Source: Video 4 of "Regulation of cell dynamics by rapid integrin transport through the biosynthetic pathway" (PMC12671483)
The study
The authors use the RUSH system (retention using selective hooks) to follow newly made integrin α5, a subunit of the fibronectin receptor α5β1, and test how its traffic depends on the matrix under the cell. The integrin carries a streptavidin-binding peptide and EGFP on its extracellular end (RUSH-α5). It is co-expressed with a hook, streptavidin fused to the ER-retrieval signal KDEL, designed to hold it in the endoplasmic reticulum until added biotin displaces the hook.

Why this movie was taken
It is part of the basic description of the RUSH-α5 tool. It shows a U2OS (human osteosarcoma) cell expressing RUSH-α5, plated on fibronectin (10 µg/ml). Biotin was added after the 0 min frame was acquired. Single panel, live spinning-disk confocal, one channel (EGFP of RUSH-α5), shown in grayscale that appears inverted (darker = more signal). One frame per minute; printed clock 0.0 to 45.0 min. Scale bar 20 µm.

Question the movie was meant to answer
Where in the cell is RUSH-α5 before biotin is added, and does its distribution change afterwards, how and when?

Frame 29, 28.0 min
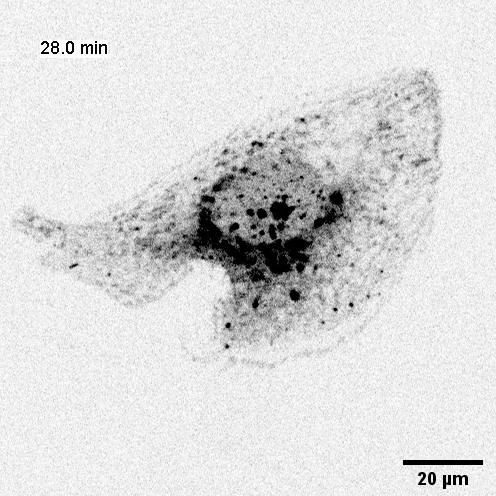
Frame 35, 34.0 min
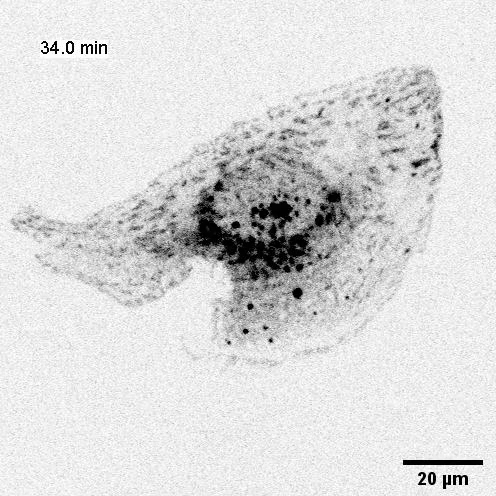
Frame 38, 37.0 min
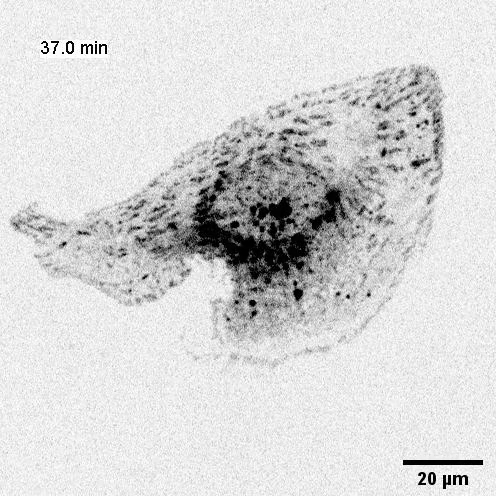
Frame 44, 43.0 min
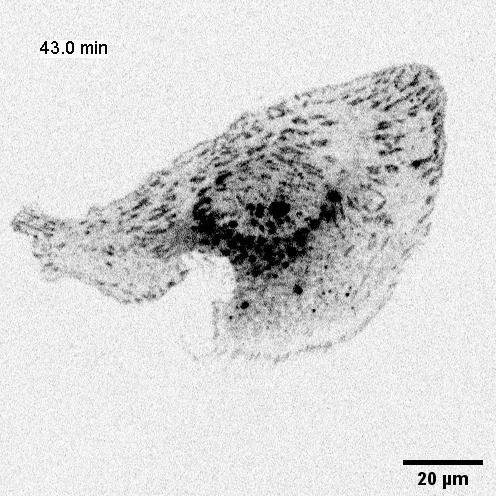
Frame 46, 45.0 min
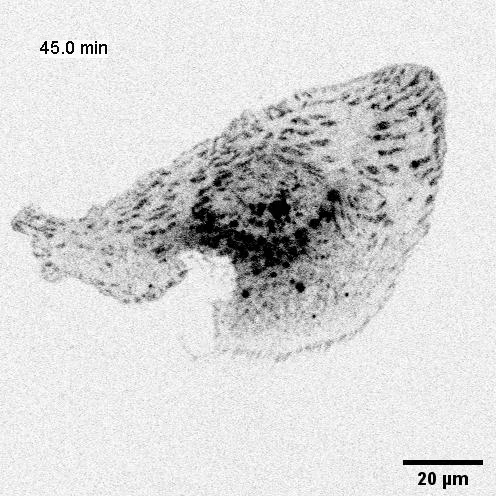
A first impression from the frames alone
New α5 fills adhesions on the side away from the Golgi, sparing the nearby lower front. Seen: from 28 min streaks accumulate along the upper side, the tail and the front corner, while the lower front has few and a faint margin through 45 min. The heavily loaded probable Golgi lies mainly on the concave, lower side of the nucleus, so proximity to it does not predict filling. Known: α5β1 is concentrated in matrix adhesions by fibronectin and actin. Inference: α5 may be delivered broadly and trapped only where mature adhesions exist, or carriers may be steered to selected cortex. The geometry argues against simple short-range delivery from the Golgi.

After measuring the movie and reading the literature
New integrin barely fills one cell's lower edge
In the one cell of this movie, a newly made fibronectin receptor fills adhesions on the upper side, front corner and tail but few in the lower front beside its main internal store; the paper shows what looks like this same cell as its example of new integrin favouring advancing over retreating edges.

The key tests for cause could not be run: this movie has one channel, no surface-specific signal and no Golgi marker, and paxillin exists only in published stills. What follows separates what is seen from what is inferred, in one cell.

Seen: from about 27 min after biotin, streaks of new integrin alpha5 build up in 4 of 4 other peripheral regions, reaching 20% of the upper side, 19% of the corner, 9% of the right front and 7% of the tail by 45 min. The lower front stays at 3% while its mean signal falls as the ER drains. Background is steady and the lower rim narrow, so rescaling or gross defocus does not explain it.

Evidence against a clean version: the lower rim brightens at 3 of 5 positions and its brighter parts match the right rim and exceed the mid-upper rim. The contrast lies in streak coverage. Filled sectors also lie near the perinuclear mass, so "away from the Golgi" is loose.

Fig. 3 D appears to show the same cell with paxillin. Before new integrin arrives, adhesions already stand on the upper side, corner, right edge and tail, in the pattern alpha5 later shows. The visible lower front has dots and a marginal row. The authors use this corner as protruding and the neighbouring notch as retracting, and plot the contrast for 49 cells on fibronectin. They name existing adhesions as the organizer and allow delivery elsewhere followed by diffusion. The nearest outside paper that I opened, PMC6605799, showed release of other cargo beside focal adhesions, with silent zones.

Inferred: retention at existing adhesions is the likeliest cause, about 65%. Two results limit it. The paxillin-positive lower-left row stays faint in alpha5, so adhesions alone do not suffice. And while the lower-left edge retracts, the right edge is static and fills, so edge advance is not required either.

The Golgi geometry disfavours short-range delivery only weakly, because microtubule transport or membrane diffusion would hide a distance effect. In 2 of 3 other movies with a visible store, nearness to it did not predict filling; the exact geometry recurred in 0 of 5. Early puncta were most numerous in the poorly filled lower front, but whether they fuse is unknown and the threshold favours that bright region.

Figs 4, 5, S2 and S5 were not opened; both figures showing this experiment were.

Verdict: a real observation, already the paper's point, with apparently the same cell as its example. Only a one-cell mismatch between early puncta, paxillin row and poor filling is left as possibly new.

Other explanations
Steered exocytosis near adhesions as main cause, about 20%. For: FA-proximal exocytosis in this paper (Fig. 2 C) and in PMC6605799. Against: early puncta are densest at the poorly filled lower front, but they may not be fusing carriers, so this is weak.

Plane or ER masking, about 10%. Against: narrow lower rim; paxillin is also sparse inside the lower front. For: the lower front is the ER-richest sector and its baseline is inflated.

Short-range Golgi delivery, about 5%. Against: the near lower front gains least; Video 7 fills one end. For or neutral: a filled sector lies beside the perinuclear mass; that mass has no marker; membrane diffusion would erase a gradient. The geometry disfavours this weakly and does not refute it.

General cargo asymmetry: not testable in this cell. In Video 5, CD59 looks diffuse while alpha5 forms streaks in 2 of 2 FN cells, by eye from a compressed merge with channel bleed.

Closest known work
PMC12671483 (source, opened): same asymmetry, apparently same cell, same two mechanisms; does not compare Golgi side in the passages read. PMC6605799 (opened passages): nearest outside paper; RUSH cargos exocytosed at hotspots beside FAs, direct tracks from Golgi to FAs, silent membrane zones, and not all FAs are hotspots; differs in cargo (ColX and others) and in not testing alpha5. Abstracts only: PMC6070338 (PKD/Rab6 carriers to FAs), PMC9061791 (Rab33b-exocyst), PMC3846482 (GM1 polarity decoupled from Golgi). Left as new: only the one-cell mismatch of early puncta, paxillin row and poor filling.

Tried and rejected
Display rescaling, saturation and gross defocus as causes. A distance-from-Golgi rule: weak positive correlation, statistically unusable. "Filling needs an advancing edge": rejected as a rule, since the static right edge fills. Automatic edge tracing jumped between ER edge and rim; kymographs read by eye. A check returned no output; rerun as a check. Videos 6 and 10 are TIRF without a visible Golgi and cannot test the Golgi argument.

